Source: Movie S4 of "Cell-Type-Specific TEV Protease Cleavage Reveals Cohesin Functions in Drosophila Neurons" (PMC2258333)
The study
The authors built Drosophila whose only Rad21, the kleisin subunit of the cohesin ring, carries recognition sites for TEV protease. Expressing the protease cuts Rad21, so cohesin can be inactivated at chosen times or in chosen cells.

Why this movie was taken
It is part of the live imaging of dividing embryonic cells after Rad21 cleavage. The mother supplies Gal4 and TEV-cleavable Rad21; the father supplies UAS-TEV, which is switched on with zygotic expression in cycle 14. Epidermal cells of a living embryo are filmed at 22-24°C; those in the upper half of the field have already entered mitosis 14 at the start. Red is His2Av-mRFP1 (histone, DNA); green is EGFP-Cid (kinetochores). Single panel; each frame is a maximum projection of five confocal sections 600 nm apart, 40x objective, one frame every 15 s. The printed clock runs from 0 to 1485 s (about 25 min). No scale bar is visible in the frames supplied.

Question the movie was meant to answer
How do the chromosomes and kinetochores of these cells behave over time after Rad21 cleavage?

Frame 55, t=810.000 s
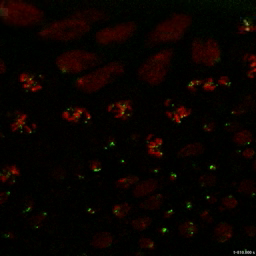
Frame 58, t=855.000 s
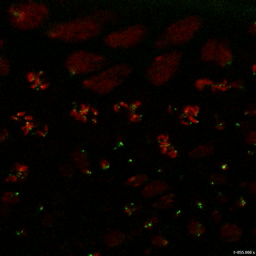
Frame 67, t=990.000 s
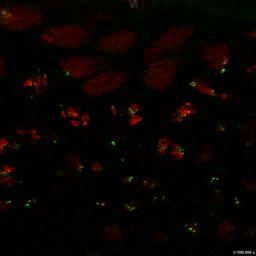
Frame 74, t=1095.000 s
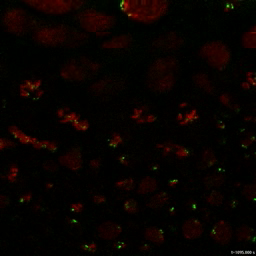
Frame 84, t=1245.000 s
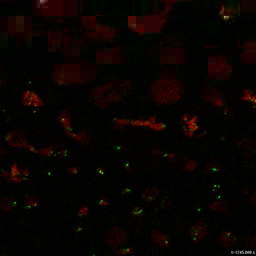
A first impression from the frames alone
Outlying Cid dots mark a stable axis minutes before chromatin stretches along it during exit. Seen: in the lower-right cell, a Cid-bearing clump stays on one side and a lone Cid dot on the opposite side from about frames 55-57 to 68, while the central rods keep rearranging. By frames 74-77 the chromatin stretches along roughly that same diagonal. In the upper-left cell, Cid dots lie beyond opposite ends of the cluster from about frame 63 to 85, roughly above and below it, and the two-lobed product at frames 94-97 runs along a similar axis. Inference: the shuffling is not wholly random. Some kinetochores may sit stably near the poles, and the spindle axis may be set long before exit while only the central chromatids exchange. The notes describe release and recapture but not this persistent polar class or the axis memory.

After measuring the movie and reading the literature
Outermost kinetochores often mark the coming division axis
In six of seven fly embryo cells whose sister chromatids had come apart too early, the outermost kinetochore dots lay within about 20 degrees of the line along which the chromatin stretched one to three minutes later, but one cell turned by more than 50 degrees, and cells in this tissue also tend to divide in similar directions.

The deciding test, labelled spindle poles, cannot be run on this material, and the strongest form of the claim, an axis fixed long before exit, came out against in part: one of seven cells turned by more than 50 degrees, and beyond three minutes the prediction is no better than knowing how the neighbours divide.

Cohesin holds sister chromatids together against the pull of the spindle. Once Rad21 is cut, single chromatids go to one pole, often lose attachment, and are sometimes caught by the other. The first reader noticed in two cells that the outermost kinetochore dots lay along the line in which chromatin later stretched.

The dots are real. In the lower-right cell a lone dot is followed for 11 consecutive frames and the opposite clump for 22, at nearly constant angles. In the upper-left cell the lower dot is continuous for 29 frames, but the upper one is essentially missing from frame 68 to 83, so the two-ended picture has a gap.

Across all seven cells with a readable exit, the line through the two most distant dots lay within 21 degrees of the cell's own stretch axis in six, 75-180 s beforehand; the seventh was 53 degrees off. The mean error was 15.5 degrees, against 31.1 when exit axes were swapped between cells (p=0.007, uncorrected). Chromatin shape did not predict the axis until the last frames. But cells here share a direction. The average exit axis of the other cells did as well or better in three of seven, including the reader's lower-right cell, and in five of seven at 195-300 s. In the five cells not chosen by the reader the earlier window gave p=0.35. Cell D swung, dots and chromatin together, from about 60 degrees to near zero in about 2.5 minutes.

The simplest account, inferred, is that outer dots are chromatids held near the poles of an ordinary bipolar spindle that can still turn. One cell in Movie S3 kept a two-pole axis for about 150 s; no opened movie can test exit. Long tracks in two cells do not prove a special polar class, as dots in a clump may swap unseen at 40x.

The source paper already reports chromatids going to poles, losing attachment and moving between poles, and Fig S2C appears to show one of these cells stretching at exit. It measures no axis in what I saw. In the same tissue with cohesion intact, metaphase spindle orientation is known to predict division orientation, and spindles rotate in human cells with scattered chromatids. What remains new is small: a rough axis memory of one to three minutes in arrested cells without cohesion.

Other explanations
1) Shared tissue orientation alone: for, six of seven exit axes lie at 142-179 deg; the neighbours' mean predicts as well as or better than the cell's own dots in 3 of 7 cells at 75-180 s and 5 of 7 at 195-300 s; against, own pairing beats permuted pairing at 75-180 s (p=0.007), and A, the one cell with a different exit axis, is predicted by its own dots (11 vs 61 deg). About 20% as the whole explanation; enough for the earlier window.
2) A distinct class of permanently polar kinetochores: for, continuous tracks of 5-7 min in A and B (2 cells); against, linking the nearest dot within 4 px cannot prove identity within a clump, A's upper dot is interrupted, B's lone dot is lost at 68, and the S3 legend describes a pole-oriented chromatid changing pole. A spread of attachment lifetimes gives the same picture. About 10%.
3) Exit already under way in the test window: for, the mean angle between chromatin and Cid axis falls gradually from 52 to 7 deg over the last 24 frames; against, in A and B the outer dots precede visible stretching. About 25% as a contributor.
4) Dots of neighbouring cells: against, cell A is isolated and the dots move with the cell through stage jumps. Below 5%.
5) Codec or focus artefact: stale blocks affect A at 76-82 and after 91; B is clean at its key frames. Below 5%.

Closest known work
Nearest: PMC11165716 (opened, passages): same tissue and division cycle, cohesion intact; metaphase spindle orientation predicts division orientation (169 NE divisions), and division can be reoriented in metaphase. Left as new: the same holds roughly, over 1-3 min, in most of seven arrested cells without cohesion, read from Cid dots alone.
PMC2258333 (source, opened): same movie; polar and unattached chromatids and exit, no axis analysis.
PMC3149067 (opened, passages): human cells with scattered single chromatids; spindles rotate after scattering, a precedent for cell D; no exit-axis prediction in the passages read.
PMC6168270 (opened, passages): Drosophila TEV cleavage in graded amounts; unstable attachments, no axis memory in passages read.
PMC4958339 (abstract only): wing disc spindle angles vary in metaphase and do not reliably predict division axis.

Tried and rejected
Chromatin shape as predictor: the histone long axis does not predict exit until the last frames (mean error 49-66 deg at lags beyond 8 frames, worse than permuted pairing; 28 deg at 5-8 frames, p=0.26), so the Cid axis is not merely a readout of chromatin shape. A starting plate across the spindle was considered, but the chromatin-to-Cid angle starts at a middling 52 deg; not claimed. A first fixed-threshold segmentation lost parts of cells and was replaced. Cell F was left out because it had no clear exit axis; cell D63-type early exits outside the tracked set were not measured. Exit onset frames were set by eye. Tests needed but impossible here: labelled poles or tubulin, 3D stacks, individual kinetochore identity. Literature searches for oscillating or persistently polar single chromatids in Drosophila found no direct match; open-access index only, so absence is weak evidence.

